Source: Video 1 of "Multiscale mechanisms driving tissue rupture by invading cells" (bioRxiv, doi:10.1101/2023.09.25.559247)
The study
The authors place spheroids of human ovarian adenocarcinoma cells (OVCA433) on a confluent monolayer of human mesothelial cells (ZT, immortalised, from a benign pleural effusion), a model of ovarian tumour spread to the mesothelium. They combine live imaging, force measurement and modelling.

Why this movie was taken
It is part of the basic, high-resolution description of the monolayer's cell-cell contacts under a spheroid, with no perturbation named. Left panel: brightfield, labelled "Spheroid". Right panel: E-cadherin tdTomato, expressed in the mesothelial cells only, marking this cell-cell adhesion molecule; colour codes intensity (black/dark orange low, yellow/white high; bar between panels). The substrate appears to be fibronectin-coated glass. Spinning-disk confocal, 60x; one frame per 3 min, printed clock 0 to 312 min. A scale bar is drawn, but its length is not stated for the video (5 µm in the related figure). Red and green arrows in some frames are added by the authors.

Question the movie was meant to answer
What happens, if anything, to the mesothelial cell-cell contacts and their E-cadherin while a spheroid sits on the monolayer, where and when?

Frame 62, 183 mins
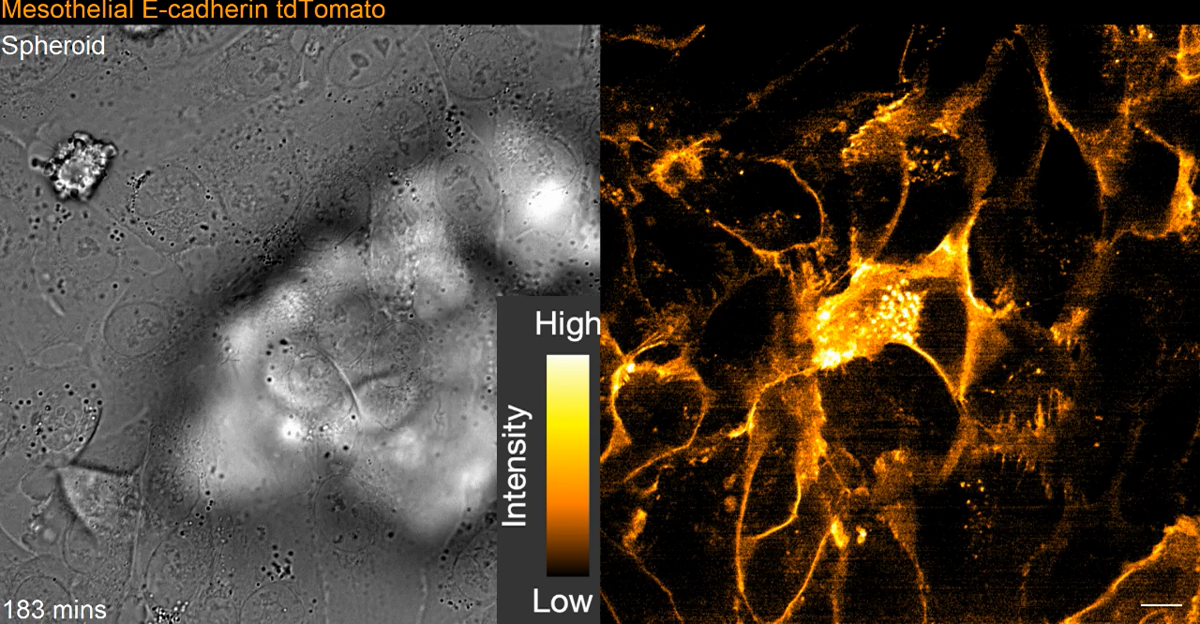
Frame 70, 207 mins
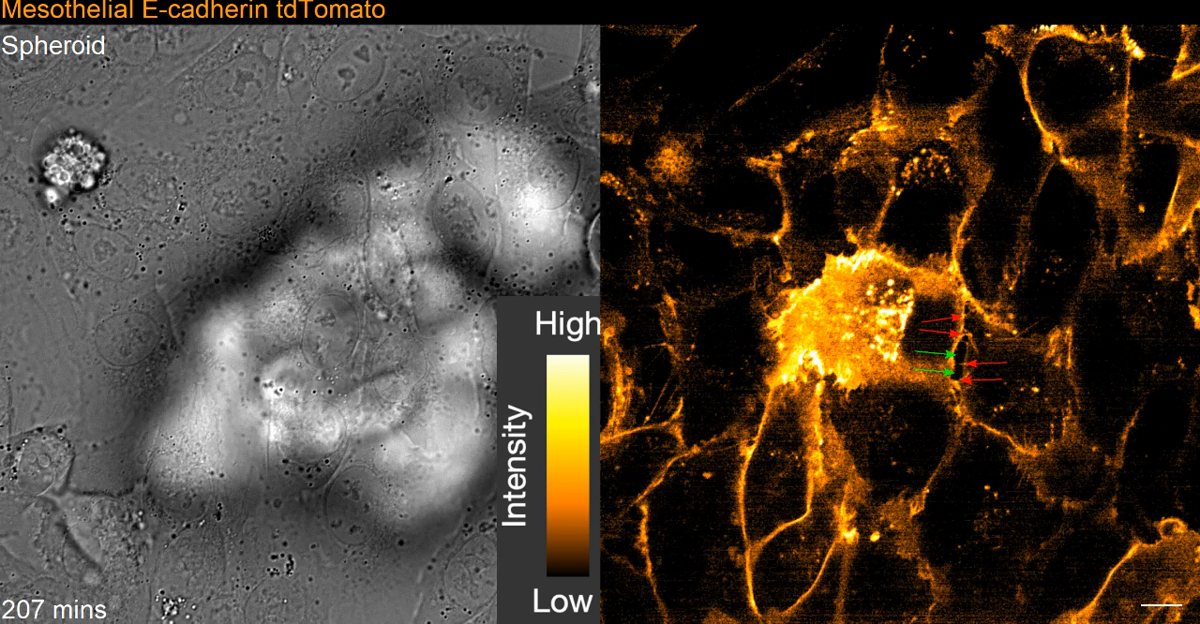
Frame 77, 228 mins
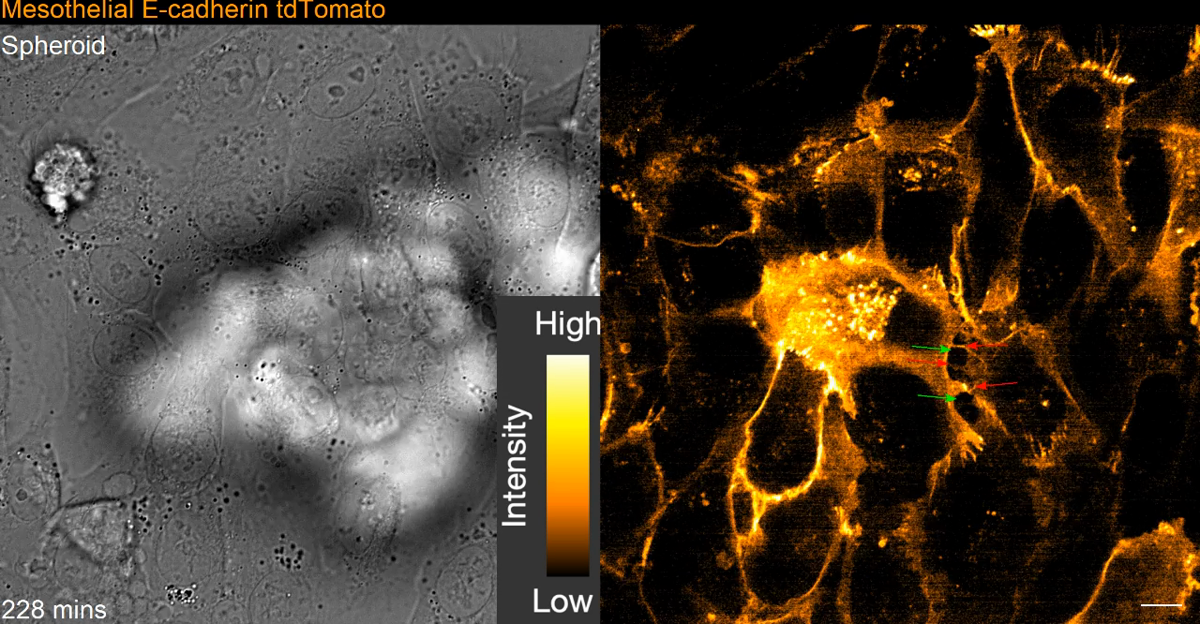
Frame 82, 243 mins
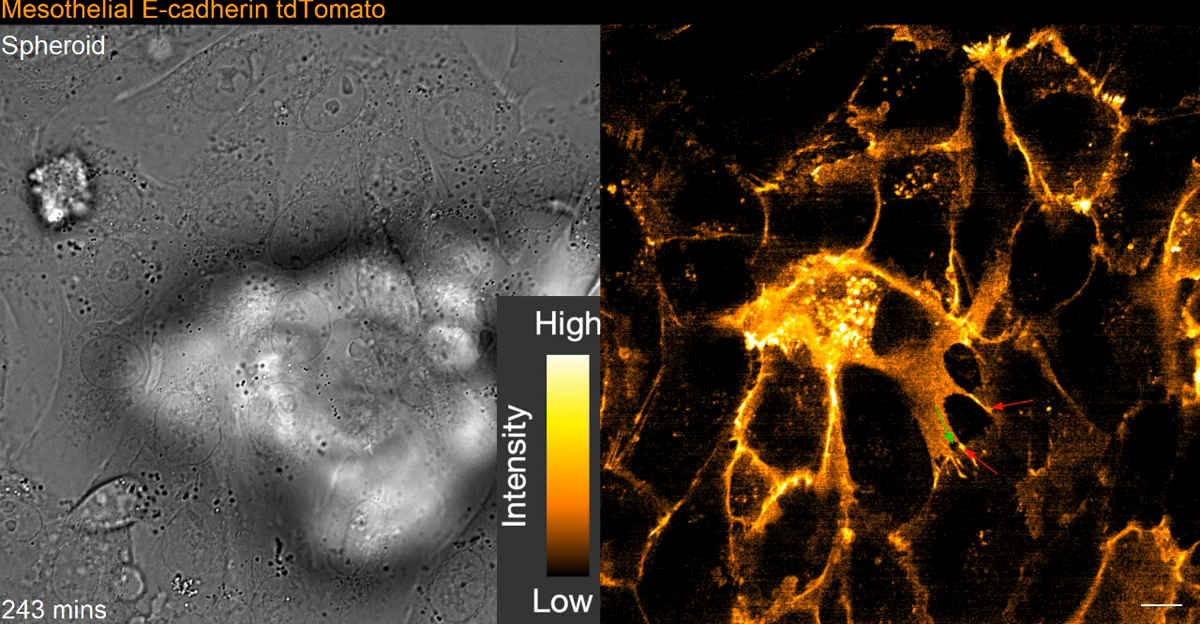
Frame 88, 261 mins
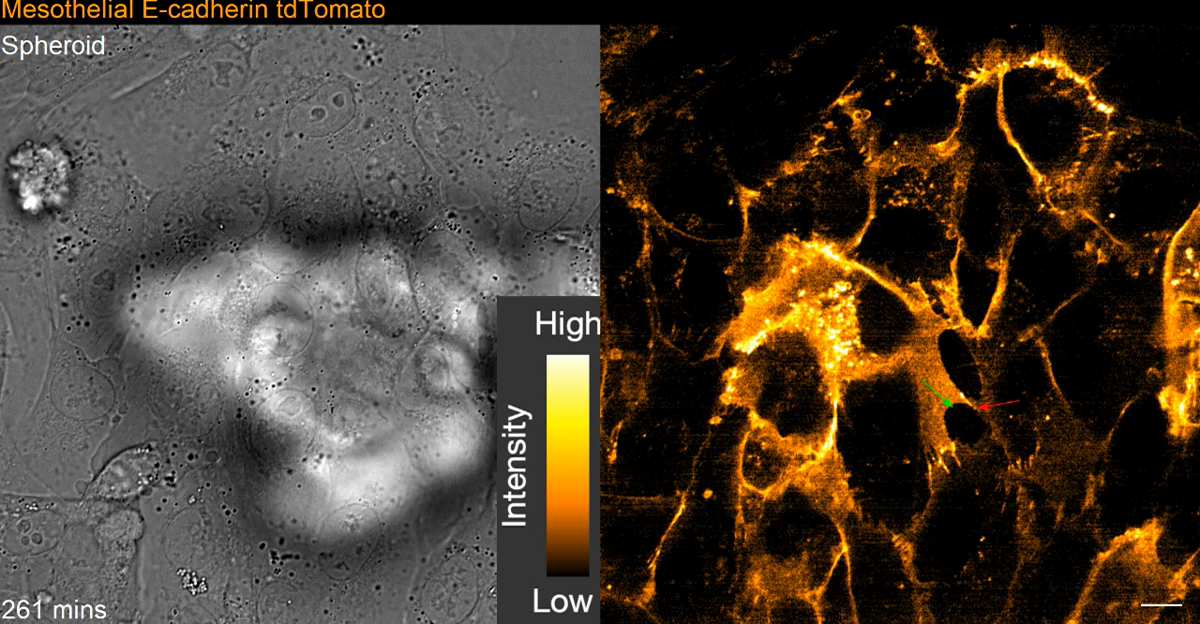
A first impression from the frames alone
The second rupture may be rear detachment of a mesothelial cell that began crawling after the first rupture freed its other side. Seen: the flank freed at the first separation is pointed at 150 min, then spreads as a broad lobed sheet mostly at 192-204 min. The junction on the exact opposite side is continuous at 198 min and shows its first slits at 201 min. It then perforates and recoils at 294 min. Inference: one break gives the cell a free edge, the cell polarises and protrudes into the space, and its own traction overloads the opposite contact. Damage would then pass across the layer from cell to cell without a new push from the tumour cells. The notes describe both events side by side but do not link them causally. This is one cell and one sequence, so coincidence and a common pull from the spheroid remain possible.

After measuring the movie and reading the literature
A moving mesothelial cell tears its trailing junction
In one filmed case, a lining cell under a tumour clump shifts and spreads towards the side where an earlier junction had come apart, and the junction behind it then tears; but the tumour clump and neighbouring cells shift the same way at the same time, so whether the first break caused the second is untested.

Causality was not tested: this is one cell in one movie, with no force map, perturbation or spheroid-free control, and the full order was seen in 0 of 3 other movies opened.

What is seen. Under the spheroid, one bright mesothelial cell loses most of its lower-left contact at 129-138 min. The contact is drawn into fibrils, one of which still ties it to its neighbour near 186 min. The cell spreads left: bright area in a fixed window rises from 165 min, is half-way at 192 and levels off at 213. Across its body, the junction with the far neighbour is continuous at 198 min, has its first slit at 201, perforates, and recoils at 294. Imaging is stable. The first reader's sequence is real, except that spreading starts earlier and the flank was not fully freed.

Before any slit, the vesicle cluster moved 39 px left and the intact junction 20 px, while the far neighbour's spikes held their x position. A wide E-cadherin band narrowed to a line at 189-198 min. This fits tensile failure of a trailing contact; tension itself is inferred.

The proposed cause is weaker. The reader suggested damage passing across the layer without a new push by the tumour. But in frames 57-62 the spheroid (-18 px), the cell (-23.5), its rear junction (-14) and the cells above (-15) all shift left, against -2 for the far neighbour; spheroid and cell velocities correlate best at zero lag, r=0.76, in one smoothed trajectory. Nor is an empty space shown: E-cadherin where the cell spreads (median 24-44) exceeds true voids (0-2), although as much as 20% of that zone is dark at 150 min.

Some measurements favour a contribution by the cell. It moved 10 px before the surge, and 14 px in frames 67-72 against 6 px of spheroid flow. Neither interval is clean, because the spheroid edge was already advancing. Later motion does not help: spheroid patches then moved in opposed directions.

In Video 4, and loosely in Video 2, a second hole opens across cells bordering a first, but those cells thin or round up. Video 3 has one hole.

Fig. 1d shows this second rupture; the authors explain it by tension from apical constriction, and their crop omits the earlier separation. They report unchanged mesothelial traction at fracture, which speaks against a traction relay. Neural crest work already shows protrusion away from a contact building the tension that breaks it.

Judgement: a real trailing-junction failure, driver undetermined. The decisive test is to cut one junction with and without a spheroid and ask whether the opposite one fails.

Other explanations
(a) First reader's relay: freed edge, polarisation, own traction, rear detachment, no new push from the tumour. About 15% as stated. For: order, opposite geometry, lobes and spikes at the spread edge. Against: simultaneous spheroid shift, cells above shifting too, retained tether, no bare gap shown, full order in 0 of 3 other movies; the paper reports no rise in mesothelial traction around fracture. Gap test: median E-cadherin in the spread-into zone is 24-44 at frames 52-58, against 0-2 in true voids and 28 in a nucleus zone, so it looks mostly covered; but up to 20% of it is as dark as void or nucleus at 150 min, and a control dim cell also reaches dark minima.
(b) Myosin or apical contraction of the bright cell, as the authors propose. About 15%. For: Fig. 2 and Video 3, other cells. Against: its bright territory spreads; but no myosin or apical area is imaged here.
(c) Unrelated failures in a layer crazing at several sites. About 7%. For: E-cadherin spikes upper left at frames 59-66 and far right throughout. Against: the rear junction is dragged before failing.
(d) Pull by the fibre tether: may contribute; straight and attached at 147-171 min; not separable.
(e) Artefact: under 3%.

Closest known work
Nearest opened: PMC5988567 (passages read). Neural crest doublets protrude away from a contact, tension builds across it and they separate; cutting the cell-cell adhesions speeds separation. Same: protrusion opposite a contact, thinning, failure. Different: triggered by collision, N-cadherin, no spheroid, no earlier rupture. Left as new: one descriptive example in which an earlier separation on the other flank precedes the failure, in a mesothelial layer under a spheroid.
PMC8337086 (passages read): mesothelial clearance depends on flow of the layer itself; no junction-level sequence.
Abstracts only: PMC4552721 and PMC2913244, E-cadherin loss repolarises forces; protrusion and Rac1 at the free edge. PMC7235313, polarisation wave from a free edge; no rupture.
The earlier outward-migration model (the preprint's ref. 11) was seen only as cited there; search did not find it.

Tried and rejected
An automatic front-edge tracker jumped (800-870 between adjacent frames) and was dropped; window area and vesicle tracking were used instead. Large brightfield 'shifts' in a check come from the spheroid and loose cells in the crop. Smoothed minima do not separate voids from dim cells (control dim cell reaches 4), so medians were used. The Video 4 threshold merges voids with dim cells early on; its reading is by eye on frames 15-37. Fixed-grid rear-junction flow has large y values (to -18 px per window), from features sliding along the line, so only x is used. My earlier argument that the cell kept moving while the spheroid was quiet (frames 72-90) is withdrawn: the small median hides opposed patch motions. Brightfield tracks are texture at unknown height and show motion, not force.

